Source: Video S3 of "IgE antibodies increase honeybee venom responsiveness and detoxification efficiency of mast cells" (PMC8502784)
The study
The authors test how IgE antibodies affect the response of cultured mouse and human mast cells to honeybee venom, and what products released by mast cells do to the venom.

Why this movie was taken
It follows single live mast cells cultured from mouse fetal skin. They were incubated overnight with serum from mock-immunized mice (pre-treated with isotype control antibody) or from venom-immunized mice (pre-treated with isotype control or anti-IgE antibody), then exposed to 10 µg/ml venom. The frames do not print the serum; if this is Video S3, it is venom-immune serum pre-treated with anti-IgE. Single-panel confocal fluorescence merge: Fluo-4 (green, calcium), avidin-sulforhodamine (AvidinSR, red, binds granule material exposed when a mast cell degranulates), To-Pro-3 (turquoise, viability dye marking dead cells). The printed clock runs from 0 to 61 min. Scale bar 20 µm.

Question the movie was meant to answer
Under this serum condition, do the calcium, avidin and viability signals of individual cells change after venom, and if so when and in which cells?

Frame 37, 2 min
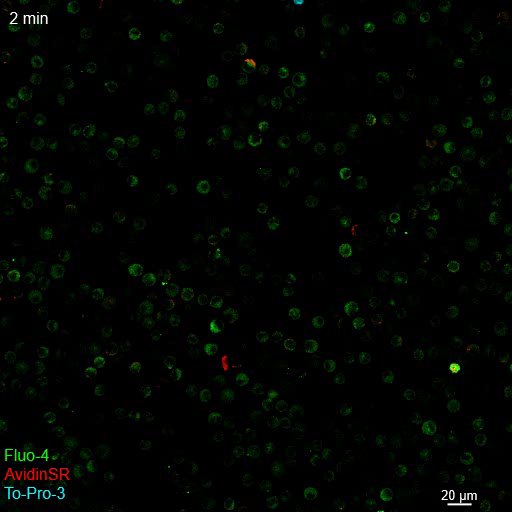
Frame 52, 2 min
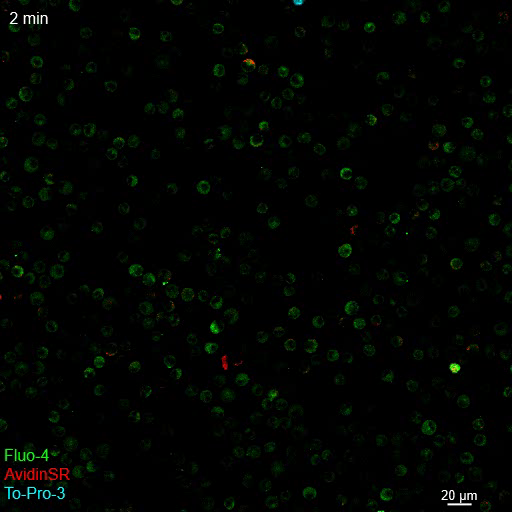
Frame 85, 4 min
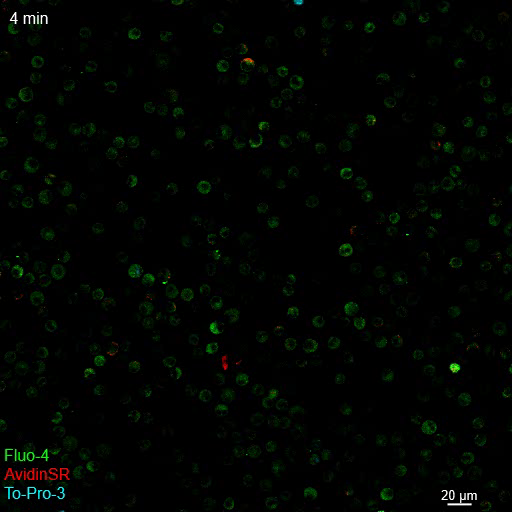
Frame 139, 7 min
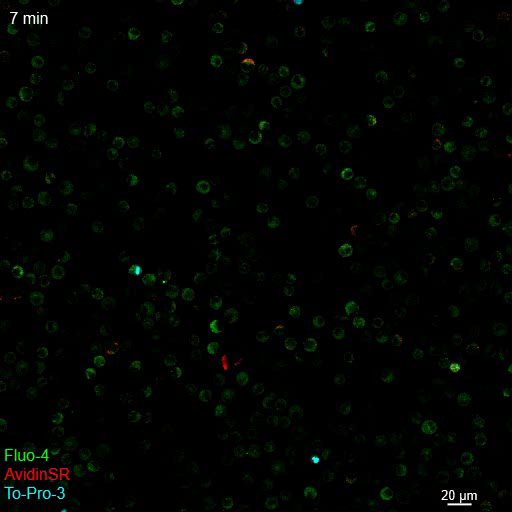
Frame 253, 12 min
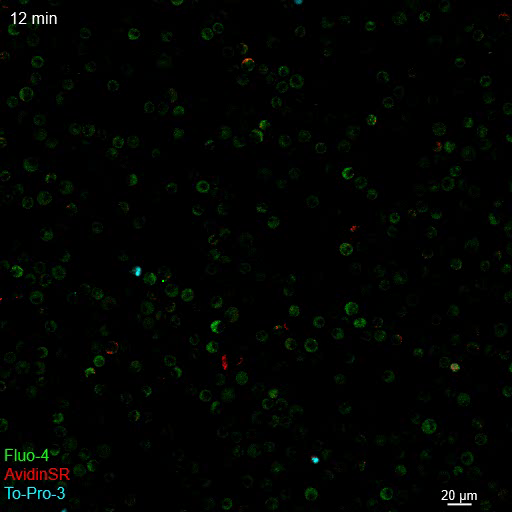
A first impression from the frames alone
Two distant mast cells lose membrane integrity almost together without a calcium surge, and granule matrix is exposed only afterwards. Seen: both cells begin to take up To-Pro-3 at about 3.7 min and reach full signal between 4.3 and 4.6 min. Neither shows a Fluo-4 surge or AvidinSR coat first. AvidinSR appears beside each stained nucleus only later. Established: melittin and phospholipase A2 can permeabilise membranes, and calcium normally floods a permeabilised cell. Inference: dye may have leaked out as fast as calcium entered, or these cells were already compromised. AvidinSR on them then reports exposure by rupture, not exocytosis. The near-coincidence hints at a shared trigger, but hundreds of neighbours survive, so these two would have to be unusually sensitive.

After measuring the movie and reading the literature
Two mast cells rupture, then show granule material
Two mast cells exposed to bee venom let in a death dye within seconds of each other at about four minutes; they lost their calcium dye over the next minutes, and granule material became visible beside them only after their membranes had failed.

What cannot be tested comes first. There is no venom-free mast-cell movie and there are no raw channels, so the cause of these deaths is inferred. 'No calcium surge' is clear in only one of the two cells.

Bee venom contains membrane-breaking toxins; the source study asks how IgE changes a mast cell's response to it. This movie is the anti-IgE condition: both nuclei sit where Fig. 2A, bottom row, shows turquoise spots. Venom was added just before recording.

Two cells some 220 µm apart begin to stain with To-Pro-3 at 3.7-4.0 min and jump towards saturation at 4.3-4.6 min, matched to about one kept frame. A third nucleus at the bottom edge, missed by the first reader, turns on in the same window. No step in the field, text or scale bar explains this.

In the brighter cell, Fluo-4 outside the nucleus stays within about 11% of baseline, no more than its living neighbour, although other masks allow a small rise. The dim cell may rise up to 1.4-fold. Fluo-4 then falls, to half about 3 min after dye entry in the brighter cell. That contradicts the suggestion that the dye escaped as fast as calcium entered, but does not show that calcium stayed low: no in-place surge was available for calibration.

A localised red patch appears beside one nucleus from about 5.4 min and beside the other from 12-15 min; the faint red step at dye entry looks like a spot fringe. So 2 of 2 scoreable cells show To-Pro, then Fluo-4 loss, with red after To-Pro. In sm4, 2 of 2 dying cells take up To-Pro before losing Fluo-4, and 1 of 2 gains red later; other cells make avidin rings without To-Pro. In sm3, 24 of 26 onsets fall at frames 691-880, but order is unreliable there, and 9 of 14 measurable cells hint at a modest Fluo-4 rise first, which speaks against a general 'no calcium' claim.

Best reading: lytic death, with avidin binding granule matrix exposed by rupture. Venom as cause is about 60%; background death is the main rival, since the paper's flow data show about 5% dead cells without venom and no increase at 10 µg/ml. The coincidence is weak: about 7% by chance given four early onsets, chosen afterwards.

The paper shows the dead nuclei; I found no report of their timing or signal order. Fast melittin permeabilisation is known in macrophages (PMC5596576). What remains is a caution from few cells: some AvidinSR comes from dead cells.

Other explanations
1. Background or handling death of fragile cells (about 35%). For: about 5% PI-positive without venom and no increase at 10 µg/ml; D faint at frame 1; no venom-free movie. Against: A, B and C switch on abruptly about 4 min after venom, not at time 0.
2. Codec or focus artefact making the onsets simultaneous (about 5%). For: compressed merge, common steps at other frames. Against: no step at 88-94 in field, text or scale bar; C starts slightly differently; A and B persist for an hour and appear in Fig. 2A.
3. IgE-type degranulation followed by death (under 5%). Against: no ring or localised red before To-Pro.
4. Calcium rise present but hidden: not excluded. For: B up to 1.43x, A's small rises under other masks, modest pre-onset rises in sm3, possible compartmentalised Fluo-4, 9 s sampling. Against: none in A beyond 1.11x with the nucleus masked.
5. Unmixed local venom (200 µg/ml stock added 1:20): possible, untested; A, B and C are widely spread.

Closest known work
Nearest opened: PMC5596576 (passages read). Melittin permeabilises macrophages to Yo-Pro-1 in 1 min or less, with lytic caspase-1-independent death. Same: fast dye entry caused by a bee-venom toxin. Differs: plate-reader population signal, macrophages, purified toxin, no Fluo-4 or granule marker. What is left as new is only the single-cell order of To-Pro, Fluo-4 loss and avidin in two mast cells.
PMC8502784 (source, passages and Figs 2 and S1 opened): same cells shown dead; order not described.
PMC13010460, PMC5711769, PMC6520368 (search abstracts only, not opened): mast-cell granule condensates that persist outside cells; mast-cell death by granule permeabilisation. Related, not the same event.
Searches returned no single-cell order of these signals in venom-treated mast cells; that covers only openly available titles and abstracts.

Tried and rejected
Step or splice at frames 88-94: none.
Small frame-difference spikes as keyframes: they follow the clock change, not used.
Early red step at 91-100 as AvidinSR: judged fringes of the cyan spot.
Bright objects at 427, 748 and 787 as calcium surges: the one inspected appears where no cell was visible, so it is an arrival, not a surge; the other two were not inspected closely.
sm3 for order of green and red: compression too strong.
Drifting dead cells as onsets: excluded after a check.

